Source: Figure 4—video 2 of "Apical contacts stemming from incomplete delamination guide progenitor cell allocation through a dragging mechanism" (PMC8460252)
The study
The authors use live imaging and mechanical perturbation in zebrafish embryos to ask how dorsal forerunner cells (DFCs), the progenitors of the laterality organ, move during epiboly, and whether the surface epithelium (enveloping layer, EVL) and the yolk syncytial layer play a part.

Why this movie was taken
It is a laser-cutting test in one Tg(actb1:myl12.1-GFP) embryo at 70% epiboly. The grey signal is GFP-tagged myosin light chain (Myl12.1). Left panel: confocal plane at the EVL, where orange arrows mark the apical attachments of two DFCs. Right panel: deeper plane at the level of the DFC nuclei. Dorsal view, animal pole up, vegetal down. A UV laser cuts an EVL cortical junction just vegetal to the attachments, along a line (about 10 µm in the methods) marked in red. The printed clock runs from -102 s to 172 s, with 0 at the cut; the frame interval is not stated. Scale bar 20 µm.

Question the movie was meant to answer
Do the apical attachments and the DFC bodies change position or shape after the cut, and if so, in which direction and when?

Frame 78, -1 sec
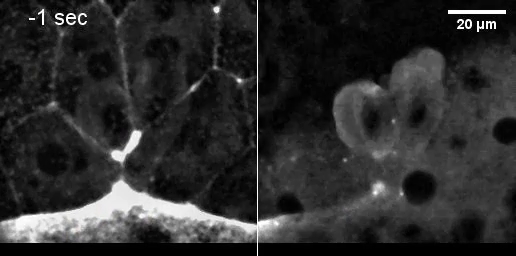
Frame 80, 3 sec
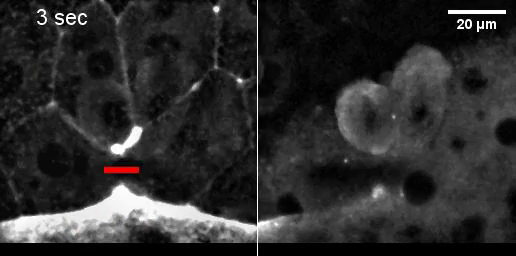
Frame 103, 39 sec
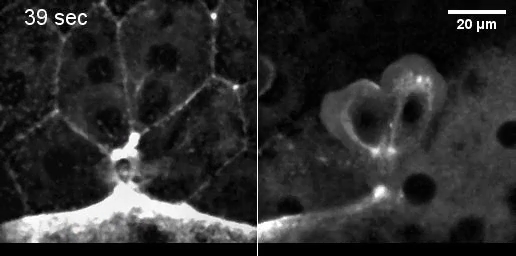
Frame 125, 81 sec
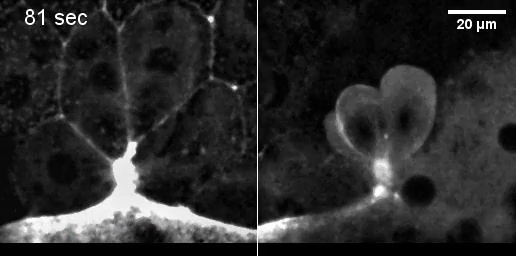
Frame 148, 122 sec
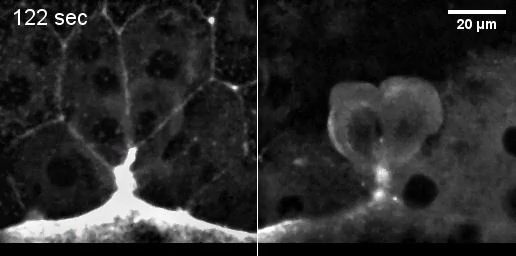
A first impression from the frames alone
Wound closure builds a Myl12.1-rich tether that seems to pull the DFCs past their pre-cut position. Seen: after the animalward recoil, a myosin-lined hole closes by about 67 s and becomes a dense bridge. The attachments and nuclei then move vegetally beyond their pre-cut level, further than flanking EVL vertices. Inference: repair reconnects the severed linkage and acts as an unplanned gain-of-pull test, the reverse of the cut. Epiboly or drift contributes part of the movement.

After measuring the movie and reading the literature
Closing laser wound drags laterality-organ precursors back vegetally
In the one embryo filmed, after a laser cut let two left-right-organ precursor cells spring back, a myosin-rich wound in the overlying skin layer shrank while the cells' attachments, their bodies and nearby skin cells moved back vegetally, a return the source paper already reports and attributes to wound repair.

The claim rests on one cut in one embryo with two dorsal forerunner cells, and the tests that would show cause (recutting the bridge, a distant wound, myosin inhibition) were not made. The most quotable part, that the cells are pulled past their pre-cut position, is only partly secure. All three landmarks do end beyond it (attachment 6.0 um, nuclei 4.7 and 4.6 um at 110-130 s), but the tissue was already drifting vegetally. After subtracting that trend the nuclei are ahead by 0.9-2.2 um, no better than a placebo prediction error of 1.3-2.0 um; only the attachment stands clear (2.7 against 1.0 um).

The rest of the sequence is well seen. The forerunner cells hang from the surface epithelium by apical attachments. On cutting, both nuclei and the attachment spring animalward by about 2 um. A myosin-bright rim builds, the hole is nearly filled at 58 s and shut at about 67 s. The bright bridge then fades.

Two corrections follow. The landmarks cross their old level at 34-52 s, while the hole is still open, and 46-67% of the return is done by closure. A restored tether is therefore not needed to start the movement, though it may help later. And the nuclei do not outrun their neighbours when measured from the pre-cut position: four EVL vertices moved 3.0-5.0 um. They do so only from the recoil peak.

What points to the wound is convergence. Between 17 and 62 s the animal-side epithelium flows 2.6 um vegetally, the margin stalls, and four of four off-axis EVL landmarks move sideways towards the wound by 1.4-3.9 um, against 0.4 um or less before the cut. Drift does not converge. Along the vegetal axis, however, two of four vertices show no excess over trend. My reading, that wound contraction gathers the nearby epithelium and its hanging cells, is an inference.

The paper already gives it. Its Results say that the constricted zone induced by wound repair pulled the attachments vegetally and restored forerunner movement; Figure 4D plots both traces ending below the pre-cut level and Figure 4E shows the bridge. Figure 4-figure supplement 1 concerns a different manipulation, and Figure 4-video 1 was designed to avoid a wound response. Cells back from a wound stretching towards it are known in Drosophila, and actomyosin rings around damaged EVL cells in zebrafish. What remains is a small description of how the flanking epithelium and margin respond.

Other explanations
1) Drift/epiboly alone. For the fast return from the peak (6.6-7.9 um by 110-130 s): about 0.05, because sideways convergence and margin stall appear only after the cut. For the nuclei lying past the pre-cut level: about 0.5; a drift of 21-29 nm/s gives roughly 2.5-3.6 um of the 4.6-4.7 um, and the remainder is within placebo error.
2) Resealed junction restores the margin/YSL pull: about 0.3 as a later contributor. For: bridge spans margin to apices, and 33-54% of the return comes after 62-72 s. Against: 46-67% of it precedes closure; the bridge fades; flow at 76-122 s (0.98 um) is about pre-cut (1.14).
3) DFC shape change or blebbing: about 0.05. For: blebs throughout. Against: they also occurred before the cut without recoil or return.
4) Focus or tilt change: about 0.05. For: single planes, no z record. Against: convergence on the wound from both sides.

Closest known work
PMC8460252 (source; passages opened): same embryo, same return, same reading. Left over: only the response of flanking EVL and margin, not found in passages read.
PMC3994776 (passages opened): in Drosophila embryo epidermis, a wound actomyosin cable draws the hole closed and cells several rows back stretch towards the wound. Same: gathering of neighbours. Differs: species, minutes-scale, no attached cells beneath.
PMC5665469 (passages opened): contractile actomyosin ring around a laser-damaged zebrafish EVL cell. Same tissue and ring type; no DFCs.
PMC4510701 (abstract opening only): gap closure by crawling and actomyosin cable.

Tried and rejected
Template tracking of the left nucleus slid to the cell edge before the cut; replaced by dark-centroid tracking, then checked over 6 settings per nucleus. My earlier reading that both nuclei overshoot beyond drift did not survive the placebo test. Track vTL locked on a static feature (0.1 um throughout) and was dropped; EVLnucTopL and EVLnucTopR (6.6 and 9.0 um at 160-173 s, faster than the nuclei) were left out because their appearance changes, though taken at face value they also speak against DFCs outrunning the EVL. The 'margin spot' jumps +1.9 um at the cut and returns; it may be affected by its search box and is not relied on. Hole-minimum intensity was limited by clipping; closure was read from zoomed frames. Figure 4-video 1 is not a repeat.

